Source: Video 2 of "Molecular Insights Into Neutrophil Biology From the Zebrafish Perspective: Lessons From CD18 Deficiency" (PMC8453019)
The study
The authors use CRISPR/Cas9 to make zebrafish lacking CD18 (gene itgb2), the shared β subunit of the β2 integrin adhesion molecules, and test what it does in neutrophil trafficking in larvae, with and without a sterile wound.

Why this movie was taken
It is part of the live imaging of blood-borne neutrophils after wounding. The tail fin tip of larvae at 5 days post fertilization was cut, and the region of the posterior caudal vein was filmed 6 h later in anaesthetised, agarose-mounted larvae. Left: CD18 WT; right: CD18 KO1 (2 bp deletion in itgb2). Green: endothelial cells (fli1:GFP); red: neutrophils (lyz:DsRed). Long arrows in the first frame label the posterior caudal vein; arrowheads mark neutrophils the authors scored as circulating. White lines are drawn overlays. Spinning disc confocal z-stacks (5 µm steps), 4.5 s apart, for 5 min (printed clock, min:s). Scale bar 200 µm.

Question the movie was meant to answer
How do neutrophils in and around the posterior caudal vein behave after tail wounding, and does this differ between larvae with and without CD18?

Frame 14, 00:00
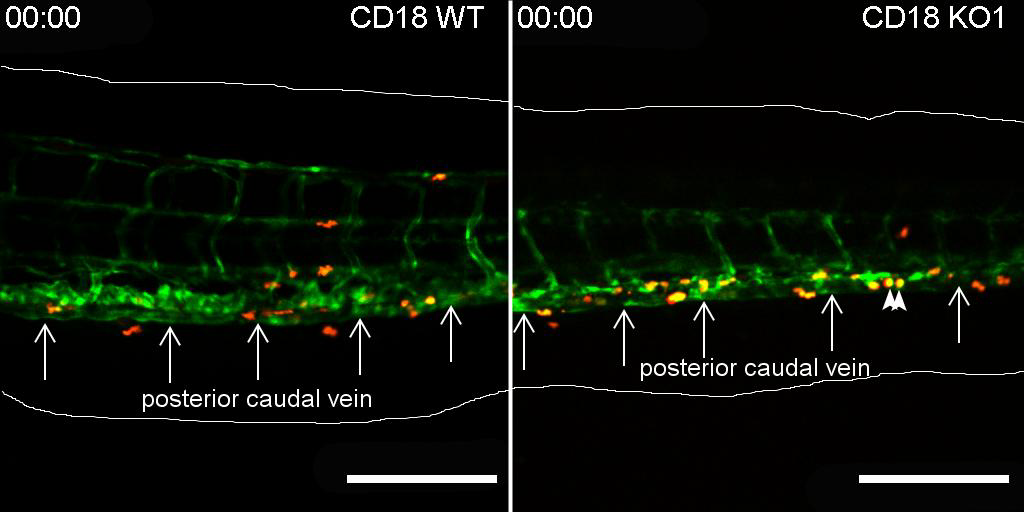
Neutrophils in the larval tail share this region with the caudal artery, the intersegmental vessels and the posterior caudal vein, which returns blood toward the heart. Around the vein lies the caudal haematopoietic tissue, known from other work as a neutrophil reservoir, so many of these cells may never have been in the bloodstream. After a wound, neutrophils can crawl to it through tissue or travel in blood. In mammals, blood-borne neutrophils roll on selectins, then use β2 integrins to grip endothelial ligands such as ICAM-1, arrest and crawl out. Without CD18 no β2 integrin heterodimer can form, so the test is whether neutrophils stay free in the flow instead of being held at the vessel wall.

Six hours after the cut, the wild-type larva has neutrophils along the vein and scattered outside it, including two in the ventral fin tissue and others higher in the trunk. Several are elongated or irregular, a shape typical of crawling cells. The knockout's neutrophils are more numerous and mostly clustered along the fli1:GFP-marked vein; many are compact, including the two rounded cells scored as circulating. This fits poor adhesion, but one frame cannot show motion, and the projection cannot separate cells inside the lumen from those beside it.

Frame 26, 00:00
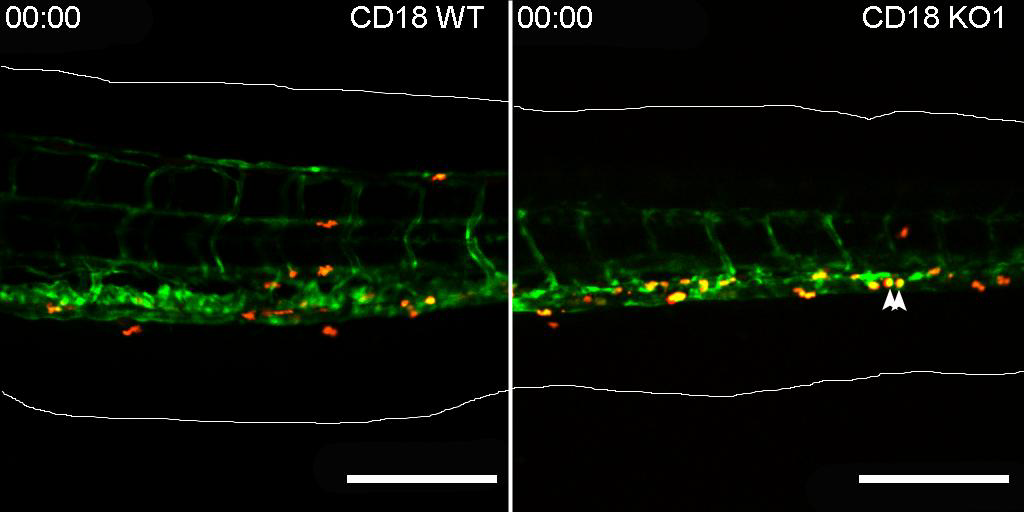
Neither larva has changed, because the clock still reads 00:00 and every neutrophil keeps the same position and outline. Only the vein labels have gone, so this interval says nothing yet about adhesion or flow.

One reading from shape needs care. In the wild-type larva, a thin, straight lyz:DsRed profile lies parallel to the posterior caudal vein. It could be a neutrophil stretched along the endothelium as it crawls, or a cell displaced between the optical slices of one stack, so its elongation alone does not show crawling. Likewise, the two rounded knockout cells scored as circulating could be unattached, or briefly resting in slow venous flow. The coming frames should help: held or crawling cells should stay traceable from stack to stack, whereas cells carried by blood should vanish or jump along the vein within 4.5 s.

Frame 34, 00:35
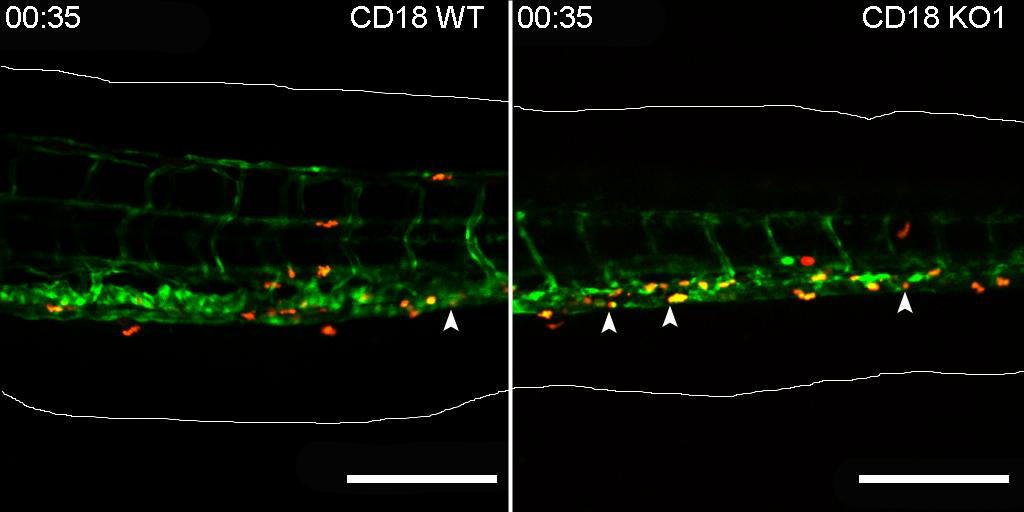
In the knockout, a subset of neutrophils is travelling with venous flow. The two rounded cells had left their places by the next stack, and matching cells then appear farther along the vein in one direction, presumably headward, while others follow. If the matches are right, they cover roughly 50–130 µm per 4.5 s. That weakens the idea that they were resting, but 10–30 µm/s is slow for blood, so selectin-type rolling, which needs no CD18, or weak flow under anaesthesia is possible.

At 00:35, paired discs above the vein, near the caudal artery, are probably one fast cell caught at two positions by successive channel exposures.

Most knockout neutrophils stay put, probably in haematopoietic tissue, and one in the trunk becomes longer and curved, so shape change does not require CD18. Wild-type neutrophils also largely hold position, with one faint cell scored as circulating at 00:35. The thin wild-type profile is breaking up: a gap opens between a faint headward part and a brighter part that contracts toward its tailward end. This gradual change fits crawling or retracting cells, perhaps two lying end to end, and rules out an outline made by one passing cell.

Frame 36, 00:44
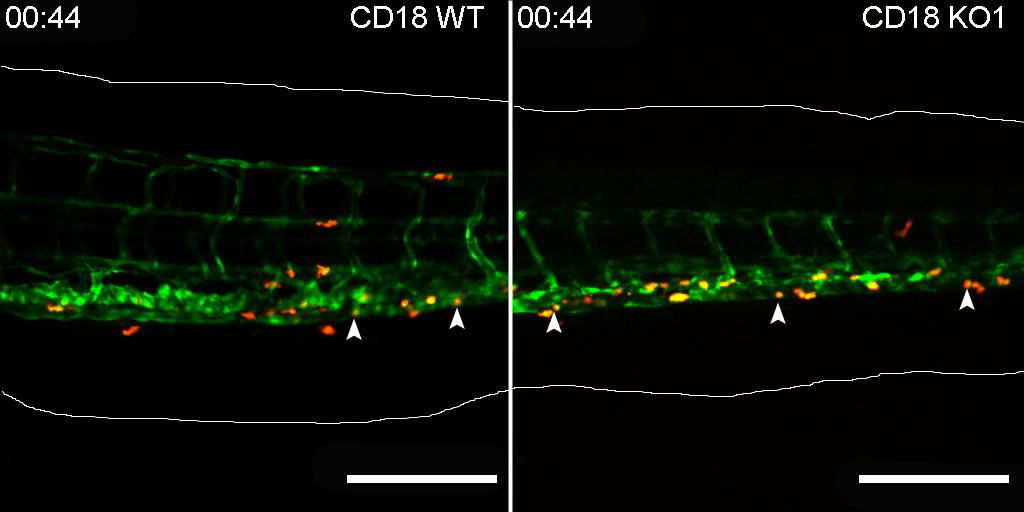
Venous flow is now carrying lyz:DsRed neutrophils in both larvae, so moving along the vein does not depend on losing CD18. In the knockout, two cells can be matched across three stacks. Each moves about 70–95 µm headward per 4.5 s (15–21 µm/s), and a third marked cell appears on the tail side. Such similar, uninterrupted advances suggest passive carriage in slow blood more than stop-and-go rolling, though smooth rolling remains possible.

The faint wild-type cell also moves headward, about 35 µm and then 95 µm if it is the same cell, while another appears behind it. Its short first step may reflect brief drag at the vessel wall, but one cell cannot show a CD18-dependent slowdown. Any difference so far lies in how many cells are in transit, not clearly in their speed.

The paired knockout discs are gone by the next stack, supporting fast passage. Most other neutrophils in both larvae stay put. The thin wild-type profile is shortening further into a compact tailward body and a faint headward one, probably two neutrophils drawing apart or one retracting, while the knockout trunk cell bends further, probably crawling or probing tissue.

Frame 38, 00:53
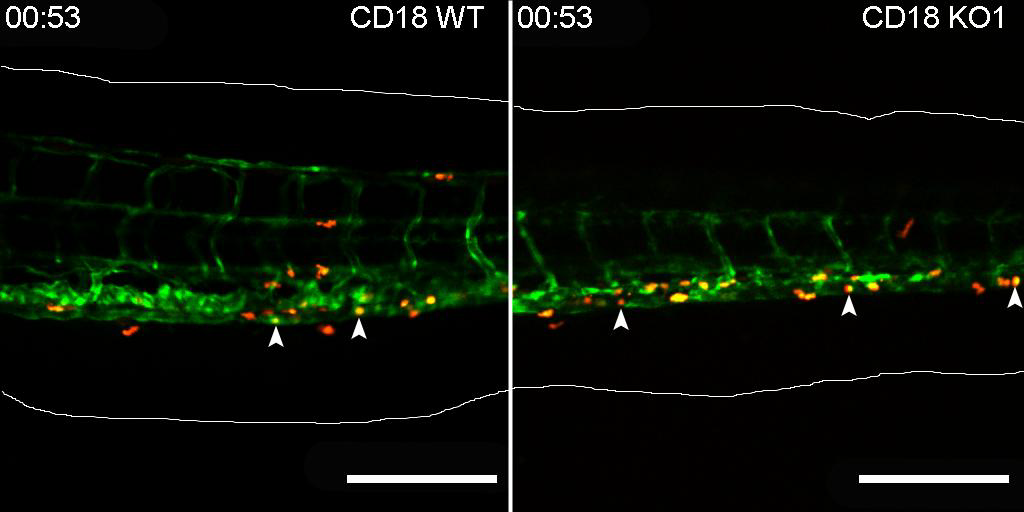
Blood keeps carrying neutrophils headward through the vein in both larvae. Two knockout cells can each be followed across three stacks, advancing about 80 µm per stack (17–18 µm/s) and 95–115 µm per stack (21–25 µm/s). The most headward marked cell has left the field, and another has entered from the tail side. No traceable cell stops, which fits carriage without capture.

The two wild-type cells first advance only about 40 µm each, then roughly 60 and 90 µm. Their shared slow step suggests a dip in venous flow rather than the single-cell wall drag I proposed earlier, though simultaneous rolling contact is not excluded. Wild-type transit is now somewhat slower, but with few cells and one larva each, local flow or vein width could explain this as well as β2-integrin contact.

Neutrophils outside the stream mostly hold position. The knockout trunk neutrophil straightens from its bent shape with little displacement, so it was probably probing tissue more than migrating.

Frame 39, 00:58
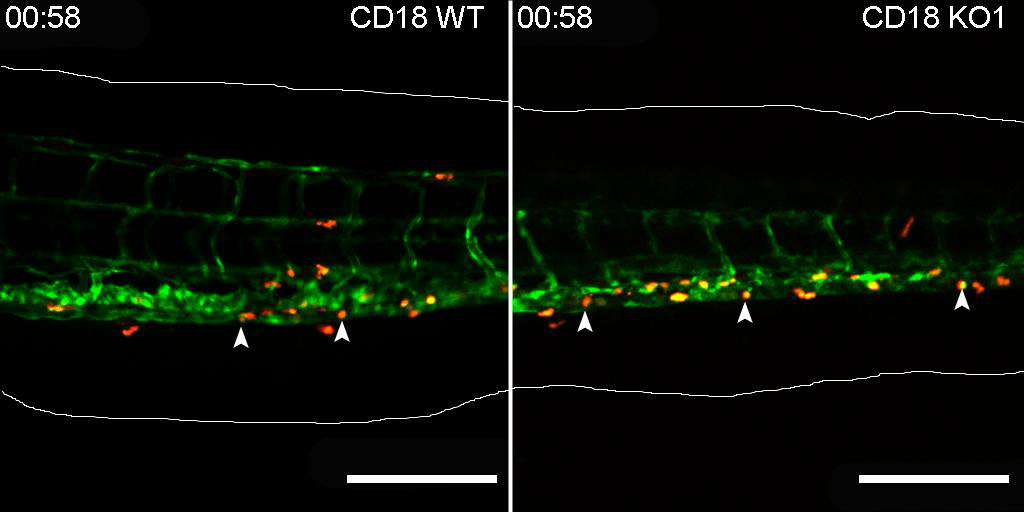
Venous carriage continues headward in both larvae, but its speed is now uneven. In the knockout, the three marked neutrophils advance roughly 50, 140 and 70 µm in one 4.5 s stack (about 11, 31 and 16 µm/s), from the most headward cell to the most tailward. Because they differ within the same interval, a change in bulk flow alone cannot explain it. Each cell's depth in the stream, local vein width or transient wall contact probably matters too, which weakens my earlier use of similar advances as evidence against rolling. Still, none arrests, and the tailward cell leaves one stationary neutrophil and passes another, so free and held or extravascular cells lie close together even without CD18.

Both wild-type cells slow again, to about 45 and 25 µm. A second shared slow step fits fluctuating flow, but intermittent rolling, perhaps with β2-integrin drag, is also possible. Neither is captured. Other neutrophils stay in place, while the knockout trunk cell straightens further without migrating.

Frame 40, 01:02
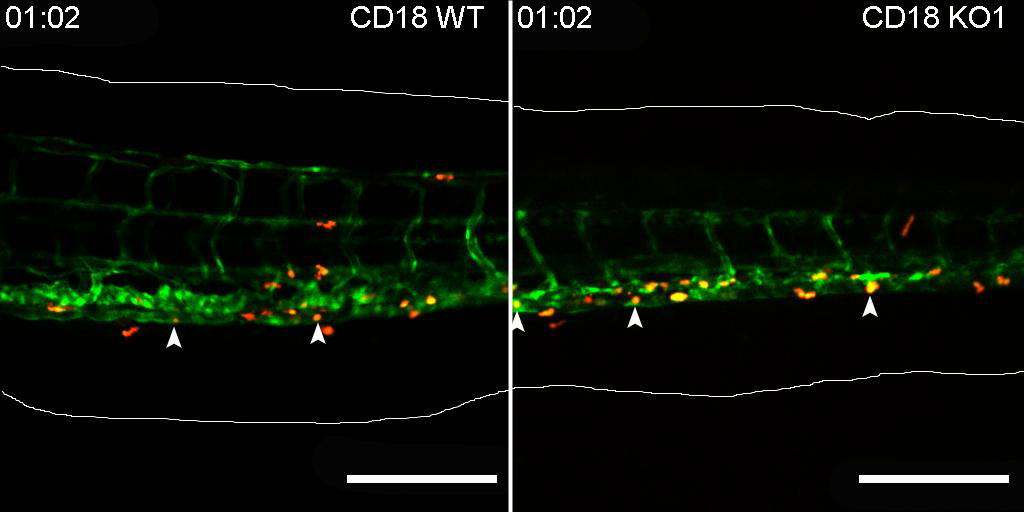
Headward venous carriage continues in both larvae, but the two wild-type neutrophils no longer keep pace. The leader speeds up to about 90 µm in 4.5 s (20 µm/s) and pulls clear of the stationary neutrophil it had overlapped, so that close pass did not end in capture. The follower advances only about 30 µm (7 µm/s), its second slow step. A shared flow dip, which I favoured earlier, cannot explain this divergence on its own. The follower may lie in slower flow near the wall or be rolling, but β2-integrin drag remains a guess.

In the knockout, the three marked cells advance roughly 90, 145 and 120 µm (20, 33 and 27 µm/s, leader to tailward). The leader's match is less secure because faint lyz:DsRed signal remains where it was, and the tailward cell now overlaps a resident neutrophil. The middle cell is again the fastest, consistent with free carriage. Most other neutrophils, including the straightened trunk cell, hold position.

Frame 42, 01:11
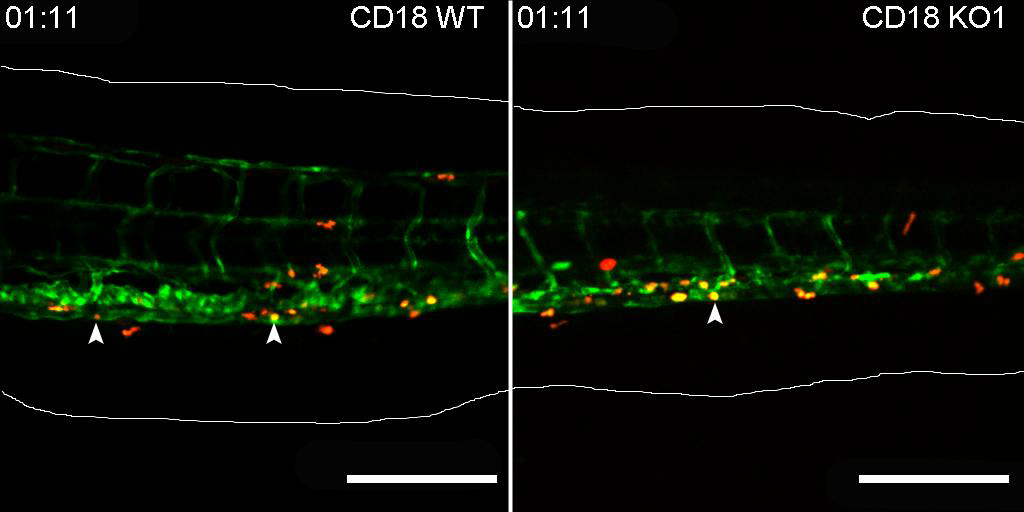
Neutrophils in transit through the vein are now clearly slower in the wild-type larva. Its follower almost stalls, advancing about 14 and then 45 µm (3 and 10 µm/s), while the leader covers about 40 and 60 µm (9 and 14 µm/s). Both slow and then recover, so pulsing flow probably contributes, but the follower's near-stall also fits rolling or brief tethering. β2-integrin involvement remains a guess, and neither cell is captured.

In the knockout, the tailward cell advances about 95 and 110 µm (21 and 25 µm/s), leaving two stationary neutrophils behind without arrest. The leader and then the middle cell leave the view headward.

A new pair of discs near the caudal artery, about 60 µm apart, again suggests one fast cell caught by successive channel exposures, and a lone DsRed disc near the tailward edge of the view suggests a second. The DsRed disc lies tailward in the arterial pair, whereas the middle venous cell's smaller channel offset appears to run the opposite way, as expected for headward venous and tailward arterial flow. Other neutrophils hold position.

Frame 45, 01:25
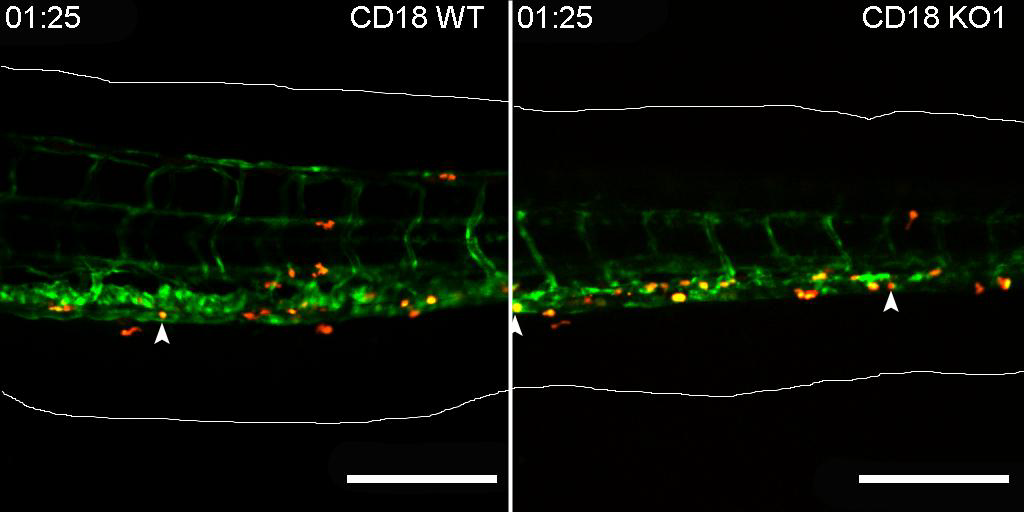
Blood flow continues to carry neutrophils headward without capture in either larva. In the wild type, the follower that nearly stalled earlier advances about 33, 78 and 38 µm in successive 4.5 s steps (7, 17 and 8 µm/s). It overlaps a stationary neutrophil on the way, then leaves it behind, so any tether was brief and reversible. The leader moves about 30 µm, close to resident neutrophils. A faint, unmarked body about 75 µm farther headward at 01:20 is probably the same cell, and it is gone by 01:25, so it most likely passed the residents and left the view.

In the knockout, one cell covers roughly 100, 70 and 95 µm and reaches the headward edge of the view. A newcomer from the tail side advances about 55, then 80 µm. Both slow and speed up together, pointing to fluctuating flow rather than adhesion. Wild-type transit remains slower on average, but its fast step overlaps knockout speeds.

The arterial discs vanished within one stack, supporting fast passage. The knockout trunk neutrophil gathers its body at its dorsal end above a thin tail, so it can polarise without CD18, though it barely moves.

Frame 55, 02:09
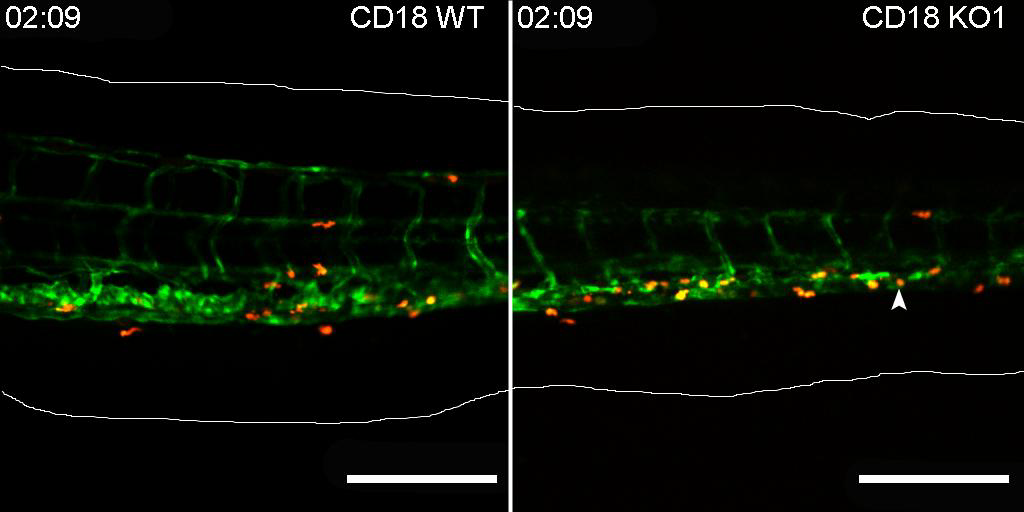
Blood carries neutrophils through both veins without arrest, and bright-cell traffic then lapses. Knockout transit is strongly pulsed. The small newcomer advances about 75 µm, while a brighter, unmarked cell behind it covers about 165 µm. In the next 4.5 s both probably jump 260–270 µm (near 60 µm/s), so a surge of flow is likelier than release from the wall; the brighter cell then moves 135 µm, leaving a stationary neutrophil behind. The wild-type follower averages about 12 µm/s over 9 s, touches a resident cell in projection, then reaches the headward edge about 105 µm on by 01:38 (23 µm/s). It was therefore carried off rather than captured.

No cell is marked from 01:43 to 02:05, yet from 01:56 two faint lyz:DsRed bodies drift headward through the knockout vein at about 10–22 µm/s. Flow persists, so the lull is mainly one of supply. A new marked knockout cell appears at 02:09.

The knockout trunk neutrophil draws in its tail, reorients along the dorsal vessel and shifts roughly 10–15 µm tailward, presumably toward the wound. The knockout fin neutrophil retracts its headward end, and a wild-type neutrophil on the dorsal vessel pulls in its rear by about 10 µm. My "probing" reading now looks too limited: the trunk cell is probably crawling, without CD18.

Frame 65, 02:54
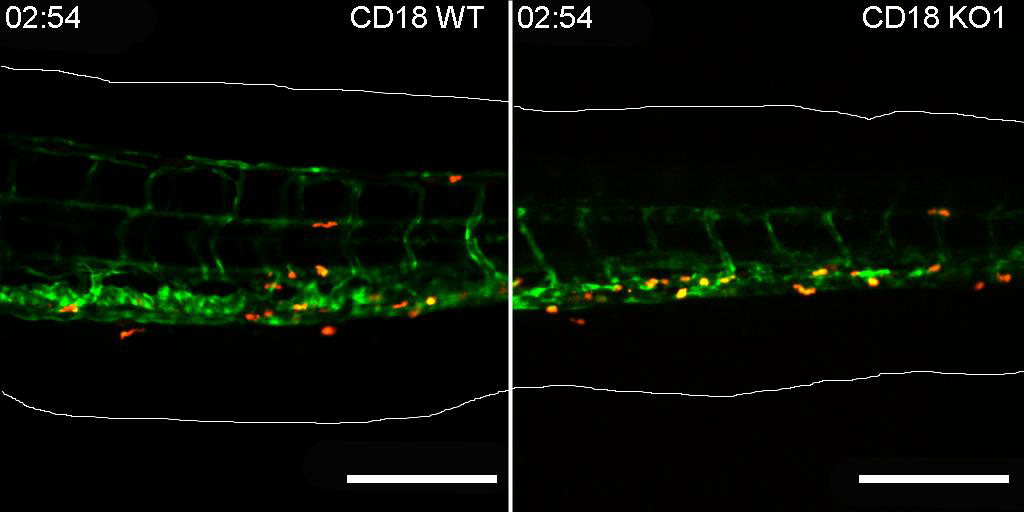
Neutrophil crawling now outlasts the venous traffic, and it continues without CD18. The knockout trunk neutrophil advances steadily tailward, its front and rear each moving about 25–30 µm in 45 s (roughly 0.6 µm/s). Its body stretches into two lobes and its rear follows, so this is real translocation and it confirms crawling over probing. It keeps to the line of the dorsal vessel; in other wounded larvae, neutrophils crawl along the outer surfaces of vessels [PMC7604347]. The knockout fin neutrophil also shifts roughly 15 µm tailward. Both directions fit attraction to the wound, though two cells cannot prove it. In other work, leukocytes in confined three-dimensional tissue can move without integrins [PMC6389632], which probably applies here.

In the vein, the knockout cell marked at 02:09 covers about 185 and then 230 µm by 02:18 (41 and 51 µm/s), if it is the same cell, overtaking a fainter one. This fits free carriage. It is gone by 02:23, and no cell is marked in transit afterward in either larva. At 02:50, however, a small unmarked cell appears for one stack beside the wild-type caudal artery, at the base of an intersegmental vessel, so circulation there has not stopped. Wild-type neutrophils mostly hold position, with only small shape changes.

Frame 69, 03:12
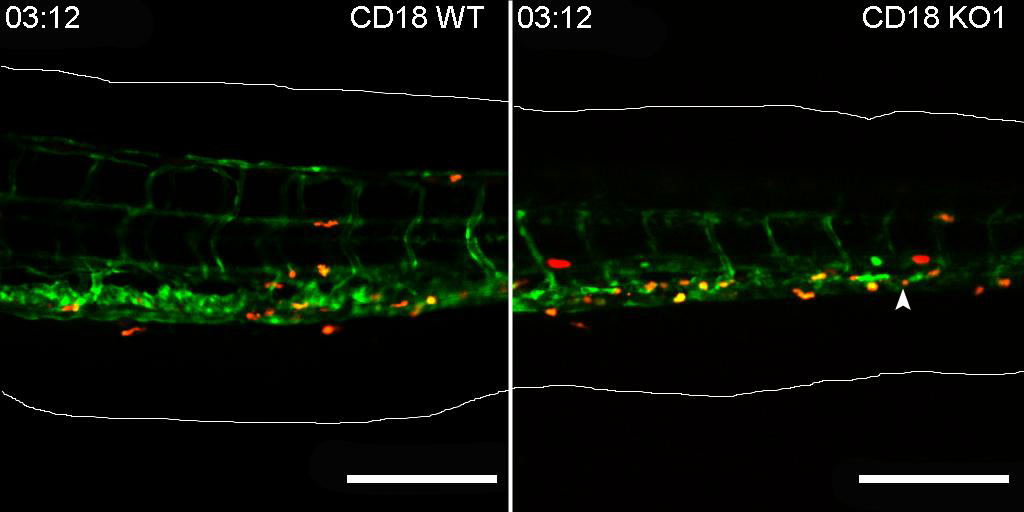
Blood starts carrying neutrophils through the knockout's vein again after the lull. A small, faint lyz:DsRed cell is marked in transit at 03:08 and, if correctly matched, moves about 80 µm headward by 03:12 (18 µm/s). One step cannot separate free carriage from smooth rolling. The wild-type vein has no marked cell, so transit remains sporadic and this lull says little about adhesion.

Bright, unaccompanied signals also appear near the knockout's caudal artery within one stack: two discs in the DsRed channel about 485 µm apart, and a GFP-channel disc about 60 µm from the tailward one. They probably come from one or two fast cells caught at successive exposures. If only one, it exceeds 100 µm/s, far above venous transit; arterial supply would put neutrophils into the vein downstream.

The knockout trunk neutrophil's rear creeps roughly 8 µm tailward while its front bends ventrally, so it contracts and turns more than it advances. Wild-type neutrophils essentially hold position.

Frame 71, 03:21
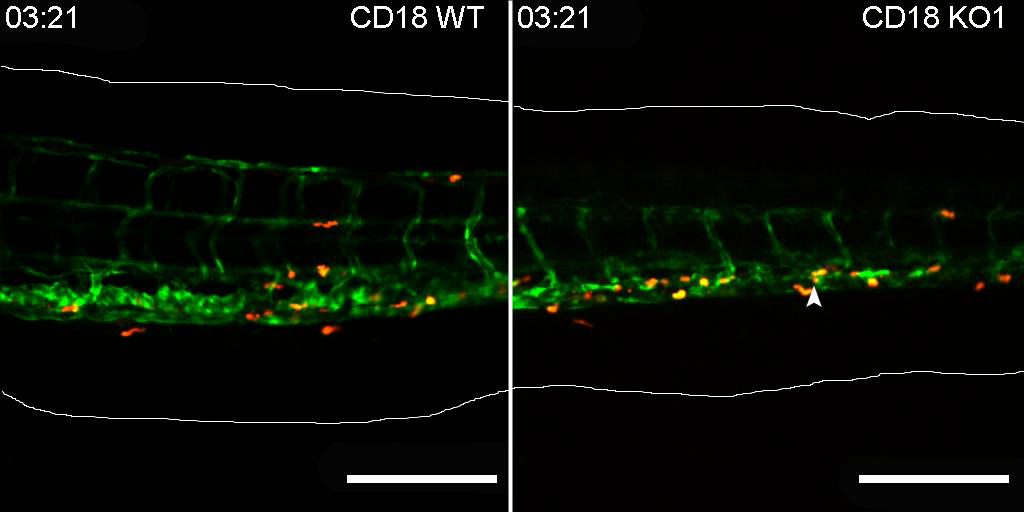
Venous flow keeps carrying the small knockout neutrophil headward, and nothing captures it. It advances about 60 µm in each of two successive 4.5 s steps (roughly 13 µm/s), slipping past one stationary neutrophil and now lying close to two others. This continuous track strengthens the match made at 03:12. Its even pace fits carriage in a slow layer of blood, but smooth, selectin-type rolling would look similar and would not need CD18.

This speed is close to the wild-type follower's average of about 12 µm/s. Slow transit therefore occurs without CD18, which weakens the idea that slower wild-type movement reports β2-integrin drag; depth in the stream and momentary flow are at least as likely.

The signals near the knockout's caudal artery vanish within one stack, again supporting fast arterial passage. No wild-type cell is marked in transit, and the other neutrophils, including the knockout trunk cell, essentially hold position apart from small shape changes.

